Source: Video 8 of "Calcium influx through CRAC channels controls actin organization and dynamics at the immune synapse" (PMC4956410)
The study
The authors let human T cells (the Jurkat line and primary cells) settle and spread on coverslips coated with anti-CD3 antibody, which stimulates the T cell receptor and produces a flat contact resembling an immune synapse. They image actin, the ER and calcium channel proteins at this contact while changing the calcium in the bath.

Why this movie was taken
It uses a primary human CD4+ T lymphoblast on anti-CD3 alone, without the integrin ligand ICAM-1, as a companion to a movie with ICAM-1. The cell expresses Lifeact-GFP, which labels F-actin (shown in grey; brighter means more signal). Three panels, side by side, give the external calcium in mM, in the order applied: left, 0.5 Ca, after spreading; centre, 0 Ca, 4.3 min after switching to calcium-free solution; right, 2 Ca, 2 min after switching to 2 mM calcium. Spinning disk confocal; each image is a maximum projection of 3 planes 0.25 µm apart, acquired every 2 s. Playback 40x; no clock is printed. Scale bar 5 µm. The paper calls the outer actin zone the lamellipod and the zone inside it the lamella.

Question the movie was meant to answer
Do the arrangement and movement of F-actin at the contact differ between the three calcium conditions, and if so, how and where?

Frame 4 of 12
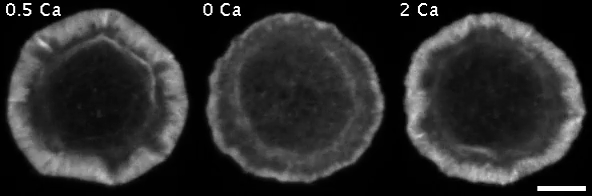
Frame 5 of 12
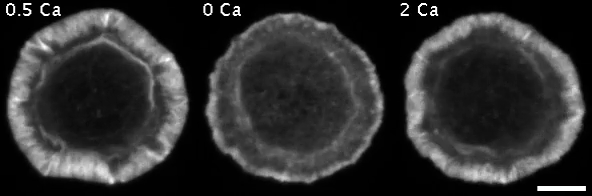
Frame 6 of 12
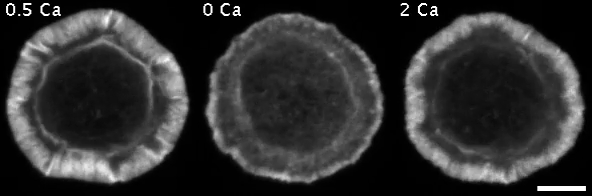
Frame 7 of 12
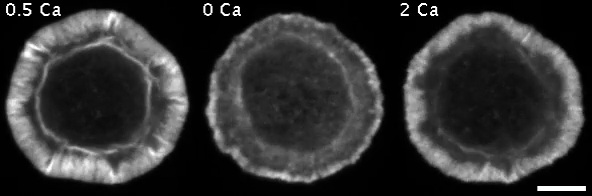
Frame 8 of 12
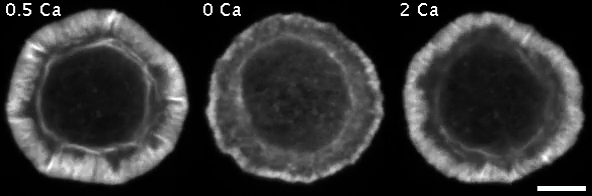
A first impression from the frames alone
The lamellar actin ring behaves as one cell-wide pulse rather than a steady stream of arcs. Seen: the left and lower lamella have almost no arcs in frame 4. Bright segments appear on several sides at frame 5, join into a nearly complete ring by frame 7, persist to frame 10, and are largely gone on the left and lower sides in frame 11. The lamellipod and its radial bundles also look brighter in the middle of this sequence than at either end. Independent turnover of each arc would not be expected to switch distant sides on and off together. Inference: a cell-wide signal, such as a calcium or RhoA/myosin pulse, may drive bundling of filaments that are already present. Alternative: the arcs move into and out of the thin 3-plane stack, because the contact tilts or the lamella lifts.

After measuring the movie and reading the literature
Flashing actin ring is probably mostly focus change
The actin ring that seems to switch on and off around this T cell changes along with the brightness of the whole imaged cell, and the companion recording shows similar sudden dimming, also without bath calcium, so a focus shift is the likelier cause than a cell-wide signal, although it was not tested directly.

T cells spread on anti-CD3 form an outer lamellipod and an inner lamella crossed by actin arcs. The reader saw arcs appear nearly all round one cell, persist, then vanish on the left and below, and proposed a cell-wide pulse.

No test available here settles the cause. The movie has no deeper stack, membrane marker, calcium, RhoA or myosin signal.

The description is right, for one event in one cell. Lamellar signal rose from 54.8 at frame 4 to 83.7 at frame 7 and fell to 60.9 at frame 11; the lamellipod and actin-poor centre followed. Sectors changed together (r 0.93), but right-hand arcs brightened without switching off.

The companion Video 7, from one cell and the same microscope, weakens the pulse reading. It has six episodes in which all zones dim, three in 0.5 Ca and three in 0 Ca; four of six regain at least half the lamellar loss within one or two 2 s frames, two do not. Arcs fade in these dips, and around the 0 Ca dip at frame 9 the same pattern returns (r 0.79). Its 2 Ca panel has none. Calcium entry is therefore unlikely to drive such steps. The lamellipod-to-lamella relation in Video 7 predicts a lamellar rise of 0.29-0.46 log units at frames 4-7; 0.40 was observed. The Methods name a focus lock for the Jurkat microscopes but not for this one.

Other measurements go against a pure focus account. The fall at frame 11, 0.288, exceeds the predicted 0.15-0.24. Fixed central spots, tried as a marker of another plane, did not follow the ring (r -0.01), so my earlier claim that they ran opposite to it is withdrawn. One lower-left arc is first visible at frame 5 beside the lamellipod, moves in by about 8 pixels and then fades in place, which fits ordinary arc formation and flow. In 0 Ca an arc brightened at frame 10 without any lamellipod change.

The most likely account, about 75%, is a shift of the imaged plane, by drift, tilt or lifting, added to ordinary arc formation. Ordinary arc formation alone is about 15%, a real pulse about 7%. Fig 5B, one Jurkat cell, shows F-actin falling when calcium rises, the wrong sign for a calcium pulse; RhoA remains untested.

The source reports arcs and flow, not a pulse. The nearest opened paper, PMC6599028, describes B-cell myosin pulses about 170 s apart. Nothing new is established; arc brightness in Videos 7 and 8 should be compared only after a focus check.

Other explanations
(1) Ordinary local arc formation and flow as the main cause, about 15%. For: an arc first visible at f5 beside the lamellipod edge moves in 8 px by f11; main 0 Ca arc contrast rises 0.31 log units at f9-f10 with lamellipod -0.003. Against: it does not explain why lamellipod and ADZ change with it.
(2) Real cell-wide calcium or RhoA/myosin pulse, about 7%. For: sectors correlate; calcium oscillates at 0.036 Hz in conjugated T cells (PMC7084896). Against: similar all-zone steps in 0 Ca (main f4; Video 7 f9, f35, f39), which argues against calcium entry but not against calcium-independent RhoA; in Fig 5B one Jurkat cell has a nearly steady calcium trace in 0.5 Ca and F-actin falls as calcium rises, the wrong sign. RhoA and myosin untested.
(3) Lamp, exposure, display or video-coding change alone, about 3%. For: f1 and 2 Ca f12 are soft and dim. Against: zones change by different factors (lamella/lamellipod slope 1.49 rather than 1) and background is flat.
Stage drift and movement of the cell itself cannot be separated.

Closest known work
Nearest: PMC6599028 (passages opened), global pulsatile myosin II forces at the B-cell synapse, about 170 s apart; same idea of a cell-wide pulse, but B cells on soft gels and much slower. PMC5560663 (passages opened): concentric myosin 2 arcs flowing inward in T cells; same structures, no synchronous pulse in the passages read. PMC4956410 (source, opened): arcs and flow. PMC7084896 (passages opened): calcium oscillations in T cells, no actin in the passages read. PMC12936205 (passages opened): outward travelling actin waves in primary T cells, not synchronous. PMC9142150 (abstract only): B-cell arcs. What would be left as new is a roughly 12 s synchronous arc pulse in T cells, which is not shown here.

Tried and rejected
Withdrawn after re-check: central spots running opposite to the ring (fixed spots r -0.01), and an arc tracked continuously from f1-f4 (that peak was the edge of the search zone; the arc is visible only from f5). Not discriminating: lamellar pattern correlation across 0.5 Ca dips in Video 7 (0.27-0.36, against 0.37-0.47 for ordinary pairs); lamellipod sharpness ratio (0.376 f4, 0.423 f7, 0.383 f12; falls to 0.34 in Video 7 f10). Excluded: duplicate frames, lateral drift over 0.5 px and saturation. Video 6 control: largest lamellar step 0.041 and 0.034 in 2 Ca, but 0.166 in its 0 Ca segment, not traced. Video 7 2 Ca: no all-zone step, arc sector r 0.02.

